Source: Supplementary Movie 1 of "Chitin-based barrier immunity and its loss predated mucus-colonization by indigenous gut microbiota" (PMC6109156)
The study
The authors compare how the gut surface and the microbes in the gut are arranged in tunicates, lancelets, fish and mice. Tunicates filter-feed on particles from seawater, so food microbes continually enter the gut.

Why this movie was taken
It is part of the basic description of feeding. It shows a live, transparent tunicate, Ciona intestinalis Type A, apparently a juvenile, in seawater with red polystyrene beads. No drug treatment is mentioned. The beads make water flow and particles visible; the animal's mucus is too transparent to see directly. The paper's anatomy for this species includes an oral siphon, an atrial siphon, a branchial sac (pharynx) with ciliated gill slits, an endostyle, a dorsal lamina, an esophagus and a stomach; none is labelled in the frames. Single panel, colour light microscopy, bright on a dark background. The printed clock runs from 10.215 s to 41.973 s. No scale bar; the bead size for this movie is not stated.

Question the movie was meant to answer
How do beads in the water move around and within the animal, and where do they go?

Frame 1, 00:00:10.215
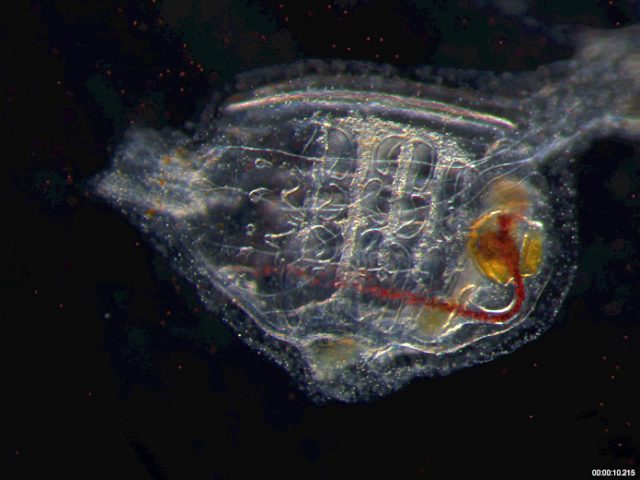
The animal is a filter feeder already well into a meal. In ascidians generally, cilia lining the gill slits draw water in through the oral siphon, across the branchial sac and out through the atrial siphon. The endostyle secretes a mucus net that traps particles, and cilia carry it across the pharynx wall to the dorsal lamina, where it is rolled into a cord and swallowed. Here the oral siphon is the tapered end opposite the stomach, the endostyle is probably the long refractile rod along one edge, and the rows of oval gill slits lie between it and the opposite, dorsal side. The bulge on that dorsal margin is probably the atrial siphon. The granules packed in the bars between slits are probably blood cells.

The beads stand in for food and expose the transparent mucus. Outside, they are scattered singly; inside, they form one continuous cord along the dorsal side, loose toward the oral siphon and denser toward the esophagus. The cord bends through the esophagus into the yellow-walled stomach, where beads form a compact core. That concentration implies capture and packaging, probably in mucus, rather than free drift. A single frame cannot show movement, so the coming frames must test whether water is still flowing and the cord is advancing.

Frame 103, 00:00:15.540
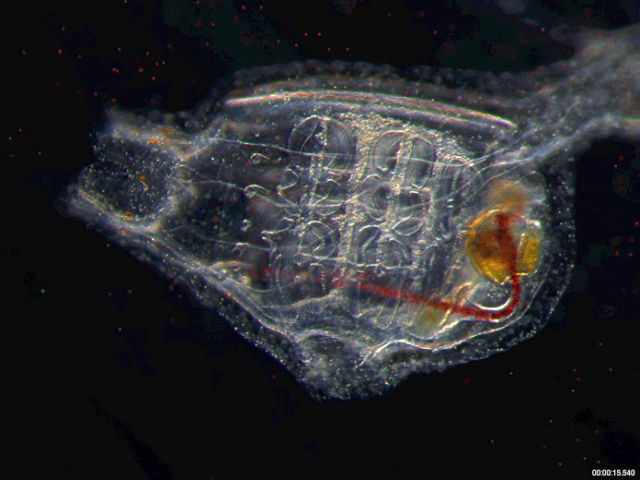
The animal reopens its oral siphon, restores its feeding current and then voids waste through the atrial siphon. The oral siphon, narrowed and puckered at the start, roughly doubles in width by about 12.9 s, then stays open. Its sphincter muscle is probably relaxing while water pressure helps re-extend the wall, since ascidian siphons lack muscles that pull them open. As the inlet widens, beads in the water outside approach it about four to five times faster, so inflow returns as the siphon opens.

The dorsal bulge holds a yellowish body that starts to move at about 13.4 s, slides outward and passes through the tip of the bulge between about 13.5 and 13.7 s, then drifts away. This exit from inside the animal identifies the bulge as the atrial siphon; the body is probably a fecal pellet, carried by exhalent flow, because the body wall does not contract as it leaves. It shows no obvious beads, so it may predate the bead meal.

On the pharynx wall, single beads already creep from the endostyle side toward the cord, and the cord's pharyngeal part creeps toward the esophagus. The cord stays unbroken into the stomach, but its esophageal part barely moves in these seconds.

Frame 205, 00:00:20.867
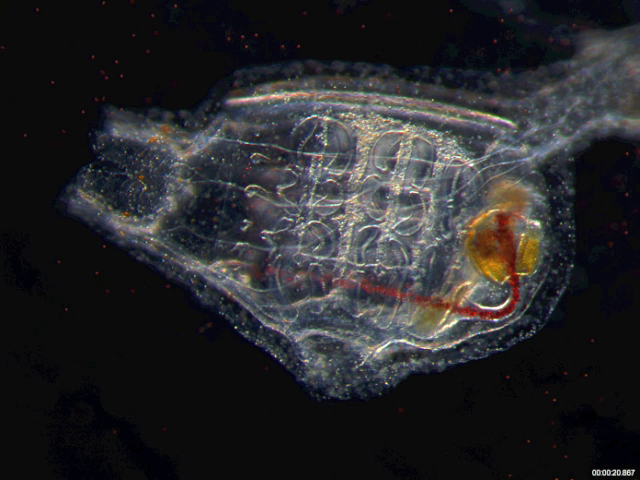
The animal feeds steadily through an open inlet, drawing beads in one by one. The oral siphon stays wide and the body wall does not contract. Beads outside curve toward the siphon and accelerate sharply at its mouth. One can be followed from the water at about 19.0 s, along the siphon in roughly 0.6 s and on into the front of the pharynx, where it slows as the cavity widens. The orange spots on the siphon stay fixed to its tissue; they are probably pigment, including the light-sensing ocelli known in *Ciona*, rather than captured beads.

Beads already on the pharynx wall move very differently: they travel slowly and steadily from the endostyle side toward the dorsal cord, more than fifty times slower than a bead in the siphon, while the gill bars stay put. Such shared, one-way motion fits beads stuck to a mucus net that cilia carry dorsally, although neither is visible.

The cord creeps along the dorsal pharynx toward the esophagus and more slowly around the esophageal bend, while the stomach core shows no clear growth. The esophagus and stomach walls hold their shape, with no visible squeezing. In ascidians generally, cilia rather than peristalsis move food along the gut, which fits a cord advancing without wall movement.

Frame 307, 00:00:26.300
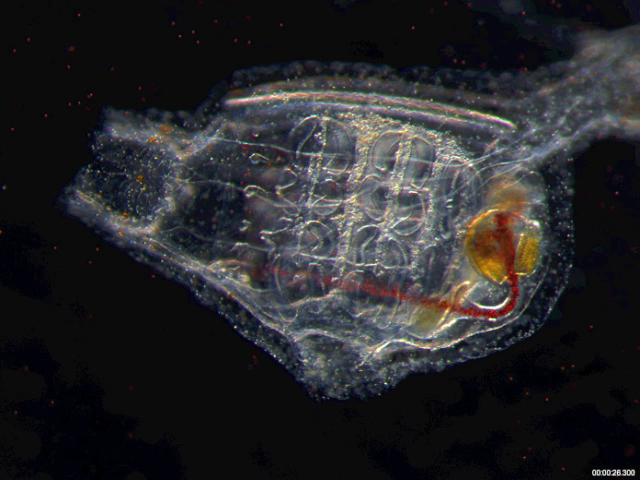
The animal's pharynx is now visibly catching beads. With the oral siphon open and no contraction of the body wall, one bead enters the front of the pharynx at about 21.3 s, slows, and by about 23.3 s halts beside the first gill slits. It then stays with the wall instead of leaving with the water, as expected if it has stuck to the mucus net. Beads captured earlier keep moving slowly toward the dorsal side, nearly all in that one direction.

The dorsal cord still begins as a loose band in the pharynx and narrows into a dense strand in the esophagus. Its graininess shifts slowly toward the esophagus relative to the gill bars, so the cord is advancing. Continued capture at the wall explains why its loose front does not empty.

Inside the stomach, beads remain a discrete strand running from the esophageal opening across the lumen. A browner patch lies beside it, perhaps older food, and clear space separates the strand from part of the yellow wall. Free beads would be expected to spread, so something transparent, probably the swallowed mucus, is holding them together. This could limit direct contact between food particles and the stomach lining, although the movie cannot show the material itself.

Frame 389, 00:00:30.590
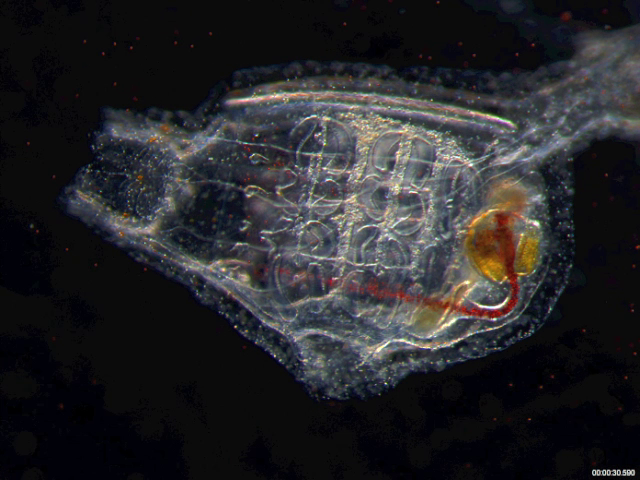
The animal keeps feeding, with its oral siphon open and body wall relaxed, and more beads collect at the front of the pharynx. Several arrive from the siphon, slow and stay near the first gill slits; every clearly moving bead on the wall then drifts toward the cord. These are newly captured particles, probably held on the mucus net. At this pace a bead caught beside the endostyle would need roughly two to three minutes to reach the dorsal cord.

The front of the dorsal cord is loose and patchy, and its clumps rearrange as they move toward the esophagus, but its overall bead content changes little. The strand through the esophagus into the stomach remains dense and advances slowly. Supply at the front and delivery at the rear therefore look roughly balanced over these few seconds.

Between the rear of the endostyle and the stomach, a pale, wrinkled patch brightens rhythmically about every 0.8 s. It is the right place and rhythm for the heart of a juvenile *Ciona*, and each brightening travels as a wave from the stomach side toward the stalk. The stomach keeps its shape, and its bead strand remains compact, so swallowed particles are still not visibly dispersing.

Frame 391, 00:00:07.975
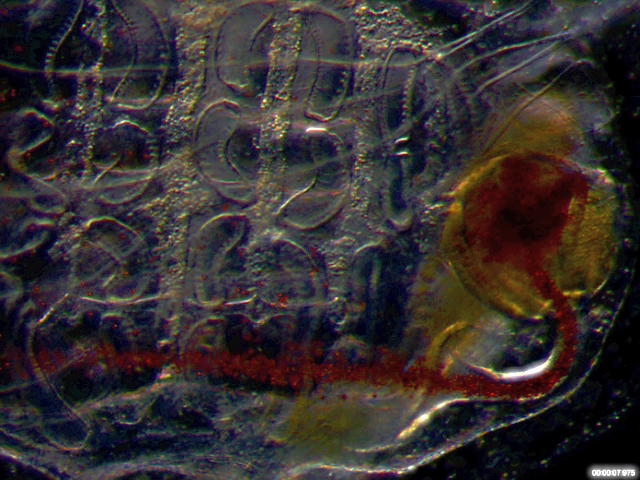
The stomach has accumulated far more food. This is a separate, closer recording with its own restarted clock, so the time between the two is unknown. The matching gill slits and blood-cell bars indicate the same animal, and its fuller stomach suggests that this recording is later.

The thin strand inside the stomach has become a broad, dark bead mass filling much of the lumen. Its edge is still fairly sharp, with bead-poor space along the lower and far walls, but elsewhere it lies close to the lining in this projection. The beads therefore still seem packaged, probably in mucus, though the wide clearance noted earlier has narrowed.

The dorsal cord is now dense and continuous well forward in the pharynx, so the pharynx is delivering more beads than before. Single beads and small clumps dot the pharynx wall toward the cord, probably caught on the mucus net. The fuller stomach is what net delivery through the esophagus, by the slow cord advance seen in the previous recording, would produce.

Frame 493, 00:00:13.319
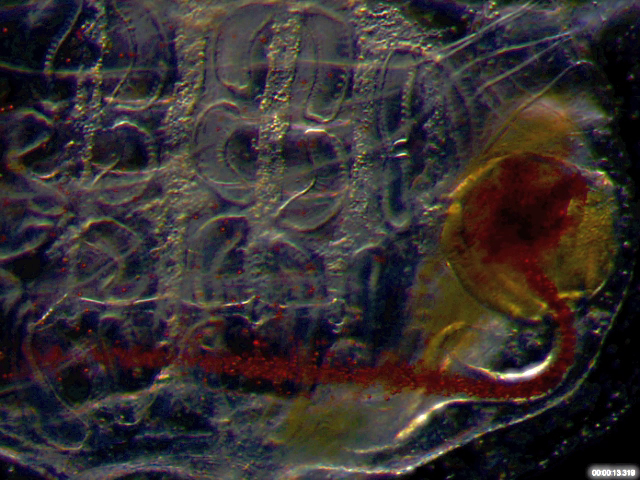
The pharynx is carrying its catch to the dorsal side in plain view. Beads across the whole visible wall move the same way, from the endostyle side toward the cord, covering roughly a gill-slit length in 20-25 s while the gill bars barely shift. Some are followed to the cord's edge, where they merge with it, including from the band between the gill slits and the cord. Such uniform motion, unlike water swirling through slits, fits a mucus sheet drawn to the dorsal lamina by cilia. The cord itself slides toward the esophagus a little more slowly than the beads approach it, and carries on through the esophagus into the stomach.

The heart beats beside the stomach throughout. Just beyond the stomach, toward the stalk, a pale, folded tissue brightens about every 0.7 s in a wave running from the stomach side toward the stalk, while the stomach keeps its outline. Ascidian hearts can reverse direction [PMC5023151], but this one does not here.

In the stomach, most of the bead mass stays still rather than turning, although beads enter along the incoming strand. Late in the interval its margin facing the bead-poor space begins to bulge below a small notch, a first sign of reshaping.

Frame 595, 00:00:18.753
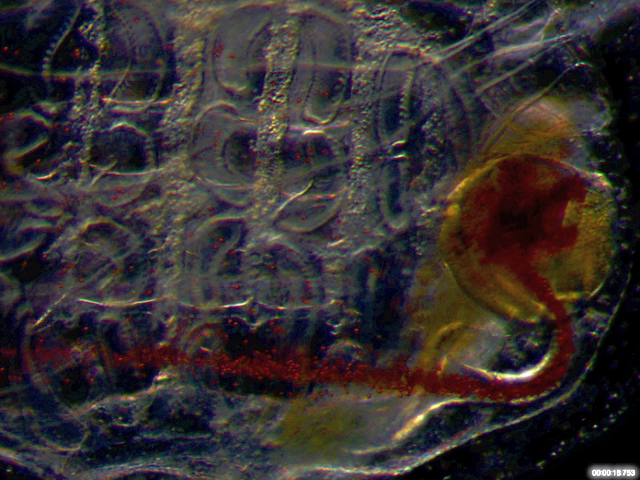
The stomach is now visibly reshaping its bead mass. On the side facing the bead-poor space, the mass extends a blunt lobe from its lower edge toward the far wall. It lengthens early in the interval and then persists, turning a sloping margin into a deep notch. The upper margin and the bulk of the mass barely move, which rules out the whole mass turning as a rigid body. The cord meanwhile keeps sliding through the esophagus and into the mass, so incoming cord may be folding or piling onto it; cilia shearing part of it is an alternative, and the movie cannot separate them. The lobe remains sharp-edged, again suggesting that something cohesive, probably mucus, holds the beads together.

The stomach wall shows no squeezing that would explain the lobe. The tissue beside it keeps beating about every 0.7 s.

In the pharynx, the front of the cord becomes slightly thinner and patchier, while beads on the wall continue toward it, every clearly moving one in the dorsal direction. Capture and transport therefore continue despite a small dip in supply. The esophageal strand stays continuous.

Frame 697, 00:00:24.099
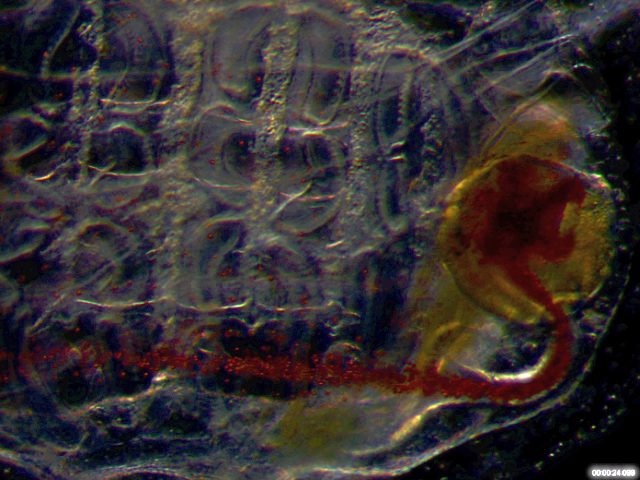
The stomach keeps working its bead mass while the pharynx keeps feeding it. The lobe bends away from the notch toward the incoming strand, rounds off and curls slightly, while the upper margin and the bulk of the mass barely change. This slow bending probably reflects ciliary flow or push from the strand acting on a cohesive, mucus-bound mass, since the stomach wall shows no squeezing and the beads still do not spread. Since the start of this close-up the bead-filled area of the stomach has grown by only about 5%, as expected of a slow but continuing supply.

The cord remains dense as it slides through the esophagus, and its front is broad and granular. Beads on the pharynx wall still move toward it at the same slow pace, and some near its edge merge with it during the interval.

Beside the stomach, the heart keeps a regular rhythm of about one beat every 0.7 s. Each beat runs as a fold of pale tissue from narrow and bright, to peaked, to spread toward the stalk, the direction held throughout this recording. That regularity fits a pacemaker-driven beat rather than irregular tissue movement.

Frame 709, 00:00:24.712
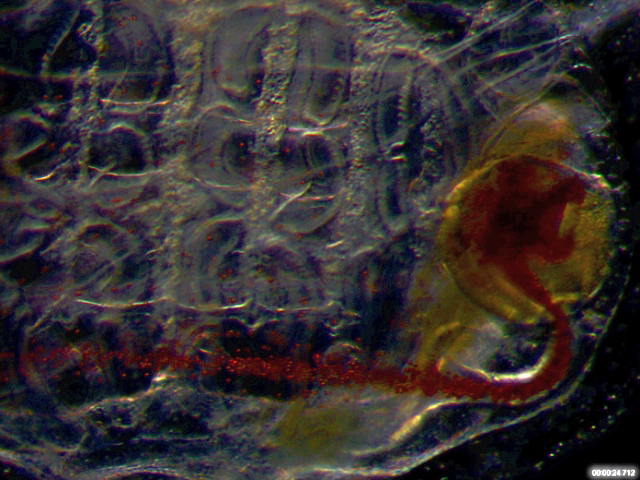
The heart completes nearly one full beat here, and its contraction can be followed as a travelling wave. A pale fold of heart wall brightens and sweeps away from the stomach toward the stalk, leaving the region beside the stomach clear by about 24.4 s. A new fold then rises next to the stomach, arches, and by 24.7 s is peaked almost as the first was at the start. This agrees with the beat of about 0.7 s held through the close-up. The steady direction fits the peristaltic wave known in the tubular *Ciona* heart [PMC5023151], presumably driven by a pacemaker near the stomach-side end and pushing blood toward the stalk. No reversal occurs in this short window.

The stomach wall and bead mass hold still through the beat, so heartbeats do not visibly churn the food; the lobe's slow bending needs another cause, such as cilia or the incoming cord. The cord stays continuous, and at the slow pace measured earlier it would hardly advance in 0.6 s.

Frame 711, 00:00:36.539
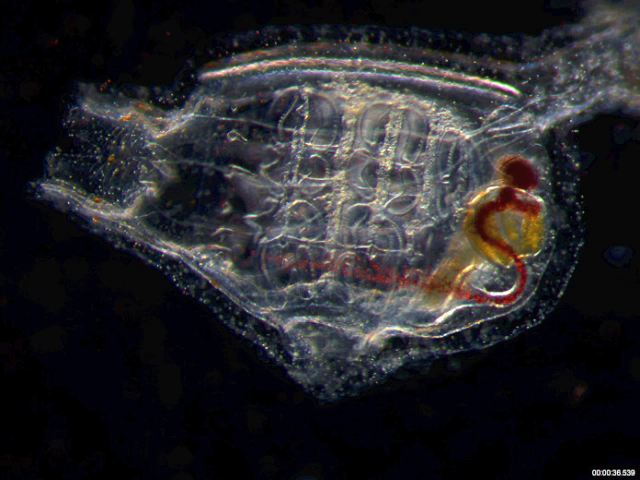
The gut has now moved beads past the stomach. This is another separate recording, at low magnification, so the elapsed time is unknown, but the matching gill slits and blood-cell bars indicate the same animal. A dense, rounded bead mass lies just outside the stomach on its stalkward side, joined to the stomach contents by a short, dark neck. The neck is probably the pylorus and the mass is probably packed in the first part of the intestine, an early stage of a fecal pellet, although overlap in projection could contribute.

The stomach's broad bead mass is gone. In its place, the strand from the esophagus arcs along one wall and bends toward the neck and the far side, leaving a bead-free center. Beads thus appear to cross the stomach as a cohesive, probably mucus-bound cord rather than dispersing, though it lies close to the lining in places.

The open oral siphon and the granular, still continuous dorsal cord suggest that feeding continues; the transfer itself was not filmed here.

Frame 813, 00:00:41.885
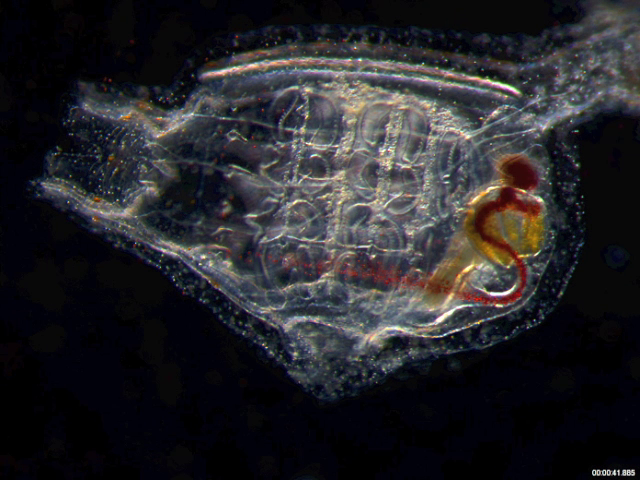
The animal keeps feeding while its stomach contents hold still, so food moves faster toward the stomach than through it on a scale of about 5 s. Beads outside drift toward the open oral siphon, one speeds through the front of the pharynx, and every clearly moving bead on the pharynx wall creeps toward the dorsal cord. The cord varies in graininess but keeps a nearly constant bead content, and it slides along the pharynx and through the esophagus to the stomach entrance.

Beyond that entrance nothing visibly shifts. The strand keeps the same arc along the stomach wall, the bead-free center does not fill, and the mass beyond the stomach neither grows nor moves away. The cord advances by less than its own width in this time, so a slowly advancing stomach strand could keep this shape, but so could a paused one. Either way, the sharp edges persist, consistent with beads bound in mucus rather than loose in the lumen.

Between the stomach and stalk, the heart beats about every 0.75 s, again with waves running from the stomach side toward the stalk, so its direction has not reversed here. The nearby bead mass stays still, so these beats do not visibly push gut contents along.

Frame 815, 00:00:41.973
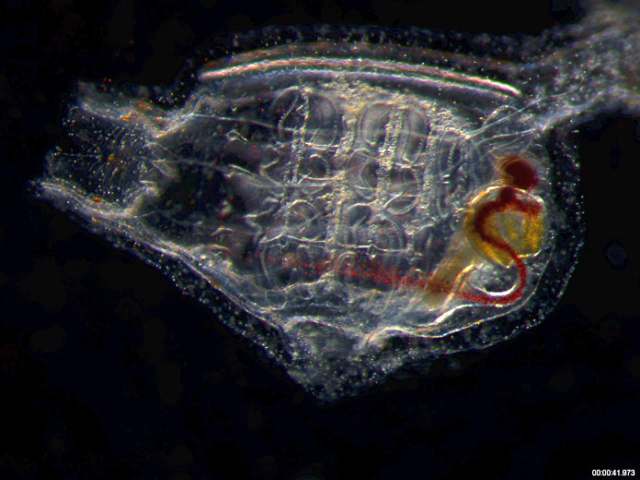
The gut contents stay in place over this last 0.09 s, too short for slow food transport to show. The bead cord keeps its course along the dorsal pharynx, round the esophagus and along the stomach wall to the mass just beyond, and the oral siphon stays open. Only the faint folds between that mass and the stalk shift slightly, as expected of the beating heart, since this interval is about an eighth of a beat.

The movie therefore ends with beads single in the water, gathered into a cord in the pharynx, and still bundled through the stomach and probably into the intestine. Transport was followed directly in stages, through the siphon, across the pharynx wall into the cord, and along the cord to the stomach, but no single bead was followed the whole way. Passage beyond the stomach rests on comparing the separate recordings. The strand lies close to the stomach lining in places, so the movie cannot show whether a mucus layer keeps beads off the epithelium.

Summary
This juvenile *Ciona* feeds by drawing in beads, catching them on the pharynx wall, carrying them to the dorsal side and swallowing them as a cord. In ascidians generally, gill-slit cilia draw water through the pharynx, endostyle mucus traps particles, and the dorsal lamina rolls the catch toward the esophagus; neither cilia nor mucus is resolved here.

The movie joins three recordings with separate clocks and unknown gaps. In the first (10.2-30.6 s), the oral siphon reopens until about 12.9 s, inflow speeds up, and a probable fecal pellet passes out through the atrial siphon at about 13.5-13.7 s. Beads then enter and some stop on the pharynx wall. In the close-up (8.0-24.7 s), wall beads move steadily to the cord, the cord slides into the stomach, and a much larger stomach mass grows a lobe. In the third (36.5-42.0 s), the strand arcs around a bead-free stomach center to a dense mass beyond, probably in the intestine. The heart beats throughout.

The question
Largely answered as far as the stomach. Outside beads speed up into the oral siphon; one was followed through it in about 0.6 s (19.0-20.8 s), and others slowed and stopped on the wall (for example 21.3-23.3 s). In all three recordings nearly every moving wall bead travels from the endostyle side to the dorsal cord, at a pace that would cross the pharynx in roughly two to three minutes. The cord advances along the dorsal pharynx and esophagus to the stomach entrance. No bead was seen leaving by the atrial siphon.

Passage through the stomach is inferred from the later load and downstream mass. No single bead was followed the whole way, and without a scale bar speeds are only relative. Sharp-edged strands and shared bead motion suggest mucus, but the movie does not show it or whether it keeps beads off the stomach lining.

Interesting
1. The stomach reshapes its contents without visible wall squeezing: the mass grows a lobe (close-up, from about 12-13 to 18.8 s), which later curls toward the incoming strand while most of the mass stays still. Incoming cord may coil onto it, or cilia may shear it. The shape change is clear; its cause is uncertain. Tracking sparse, differently labelled beads, with lectin-stained mucus, could separate these.

2. The heart sends contraction waves from the stomach side toward the stalk in all three recordings, about every 0.8, 0.7 and 0.75 s, while the nearby bead masses do not move with the beat. This suggests the beat does not churn food. Rate and direction are well supported; *Ciona* hearts can reverse [PMC5023151], but none did here. Minutes of continuous imaging would test reversal and coupling.

3. A probable pellet leaves just after the oral siphon finishes reopening and inflow has risen about four- to fivefold, with no body contraction. Restored flow may help flush waste, but this is one event and could be coincidence. Recording many expulsions with both siphons and tracer flow in view, and gently touching the siphon to trigger closure, would test the link.

